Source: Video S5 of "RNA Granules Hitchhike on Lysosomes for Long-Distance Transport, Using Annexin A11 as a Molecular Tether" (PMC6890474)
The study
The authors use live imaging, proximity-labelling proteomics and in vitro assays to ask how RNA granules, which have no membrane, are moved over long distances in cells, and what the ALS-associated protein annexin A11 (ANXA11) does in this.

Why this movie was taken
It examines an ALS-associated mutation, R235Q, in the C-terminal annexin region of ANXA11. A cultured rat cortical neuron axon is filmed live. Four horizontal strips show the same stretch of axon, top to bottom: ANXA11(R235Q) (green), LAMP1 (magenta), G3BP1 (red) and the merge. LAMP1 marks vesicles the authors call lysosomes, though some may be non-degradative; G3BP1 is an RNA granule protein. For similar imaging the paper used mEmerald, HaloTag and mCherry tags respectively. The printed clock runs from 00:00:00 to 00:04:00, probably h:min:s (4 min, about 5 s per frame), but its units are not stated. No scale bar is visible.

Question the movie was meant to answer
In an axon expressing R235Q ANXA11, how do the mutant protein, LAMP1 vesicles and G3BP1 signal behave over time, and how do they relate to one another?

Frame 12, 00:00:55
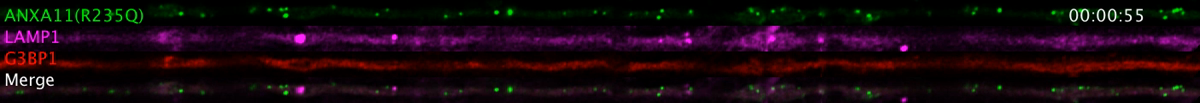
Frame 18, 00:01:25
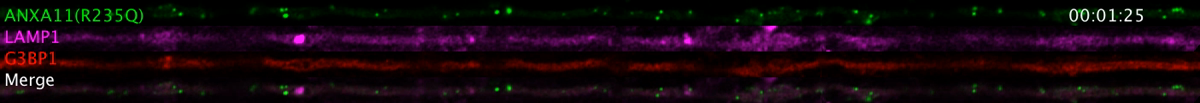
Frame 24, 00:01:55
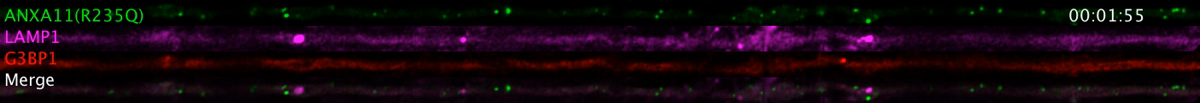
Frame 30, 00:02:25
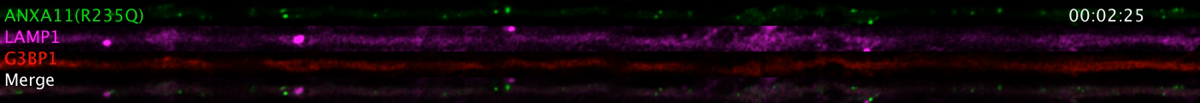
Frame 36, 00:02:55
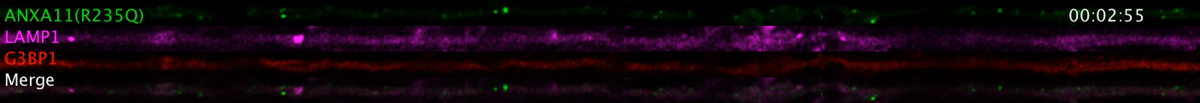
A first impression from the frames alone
A compact G3BP1 body keeps pace just ahead of a fast LAMP1 vesicle with no visible R235Q ANXA11. Seen: a compact G3BP1 spot enters at one end at 00:01:40. Later spots lie ahead of the same bright LAMP1 vesicle at 00:01:55, 00:02:00, 00:02:15 and 00:02:20. The lead is always in the travel direction, at about a third to a half of one 5 s step, and no matching mutant punctum is seen. Inference: a roughly constant fraction of the step is what sequential channel capture of one moving pair would give, so some granules may still ride LAMP1 vesicles in a mutant-expressing axon. Endogenous ANXA11 or another tether could hold them. Against this, fast pairs in the wild-type companion movie reportedly show almost no lead. A granule at the leading tip, on a thin tether or on a separate carrier therefore remains possible.

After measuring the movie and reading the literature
RNA-granule spot runs ahead of a moving vesicle
In one nerve-cell axon making an ALS-mutant annexin A11, a single bright G3BP1 spot runs just ahead of one fast LAMP1 vesicle; the gap may only reflect the colour channels being recorded at different moments, which is untested, and rare leftover co-transport is already in the paper's bar chart.

The tests that would settle the cause (channel order and delay, simultaneous imaging, single-label controls) cannot be run here, and the one available comparison goes against a delay: in the wild-type movie fast pairs coincide to 0.6% of a step (4 pairs, 7 steps).

Granules carrying G3BP1 are thought to ride along axons on LAMP1 vesicles, held by annexin A11; R235Q weakens that hold. In the mutant movie one compact G3BP1 body enters at 01:40 and is clearly seen at x = 843, 739, 605, 282 and 189 (frames 24, 25, 26, 28, 29). A LAMP1 vesicle follows at 869, 782, 652, 329 and 235. The body leads in 5 of 5 frames, by 26-47 px, or 0.28-0.49 of a step. Sliding the G3BP1 track along the axon never gave more than 2 of 5 such matches. Stacking along the vesicle's path gives G3BP1 7.6 at 0.3 of an interval later (random 99th percentile 4.6); another vesicle gives nothing there. So the first reader's observation stands, for one pair in one axon. The vesicle is faint by 02:20, and the bright one that later stops at the left is probably different. No mutant punctum is seen in 4 of the 5 frames; the fifth is masked.

Misregistration and simple bleed-through are excluded. The cause of the gap is not shown. A channel delay explains its direction and size, and a second pair (f48-49) that goes from 8 px to about -1 px as it slows. But a fixed 42 px gap fits the five strong frames as well, lead follows step size only weakly, and axon wobble was uninformative. Methods gives no channel order. A true gap would be several vesicle widths, too far for contact, and would point to separate carriers. I put the delay reading at 0.55 and separate carriers at 0.25. Any role of endogenous annexin A11 is untested.

The biological core is already in the paper: Figure 7B shows G3BP1 co-trafficking under R235Q as very low but not zero, the text says 'drastically reduced', and Figure 5F shows R235Q puncta rarely move with lysosomes. The forward gap was not found in the source parts examined or in the papers read. This is best kept as a single residual event with an unexplained, probably technical, offset.

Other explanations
(a) Separate carrier or convoy, G3BP1 body truly about 42 px ahead, 5-7 vesicle widths (LAMP1 width 6-8 px in most frames), so not in contact. For: constant gap fits equally well; Video S4 shows no lag; 3 of 11 G3BP1 transients have no clear LAMP1 partner. Against: steps vary from about 80 to 177 px while the gap stays 26-47 px; the second pair closes its gap. About 0.25. (b) Delayed LAMP1 bleed-through into red. For: a delay would mimic a lead. Against: V2 (110-126 LAMP1 units against 131-164) leaves nothing at that lag; red is absent at f27 with LAMP1 at 153. No single-label control exists. About 0.05. (c) Granule at a leading tip or on a long tether: would need a 42 px link. About 0.05. (d) Chance pairing or mis-linked vesicles: 0 of the tested rigid shifts gave 3 or more hits, but V1/V2 are ambiguous after f28. About 0.1. (e) Registration error: excluded by zero static shift.

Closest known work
PMC6890474 (source, opened) is nearest: same mutant and cargo, co-trafficking reduced but not zero; it does not mention a lead in the parts read. What is left as new is only the forward gap in one pair, which may be an acquisition effect. PMC6333918 (passages read): RNA granules and Vg1RBP co-move with Rab endosomes while most Vg1RBP signal is not co-transported; no ANXA11 mutant. PMC11156585 (passages read): loss of axonal lysosome-related vesicles depletes a subset of axonal mRNAs. PMC11928461 (passages read): ANXA11 couples RNP granules to lysosomes; nothing on R235Q in the passages returned. PMC5132087 (passages read): cargo pairs imaged simultaneously in axons; no lead found there.

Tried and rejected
Registration error (static shift 0); simultaneous bleed-through; delayed bleed-through (V2); noise (random-position stack); chance pairing (rigid shifts, at most 2 of 5 hits). Tests that did not decide: lead against step size, constant gap against delay, axon wobble. Hidden ANXA11 on the pair by stacking: 5.4 at lag 0.1 against a random 95th percentile of 5.1, marginal, with standing puncta in the path; not claimed. G3BP1 on the vesicle stopped at x about 70 in f32-37: none above z 4 there, which counts against a pair if that vesicle is V1, but it is probably V2. One combined script gave no output and was rerun as checks.

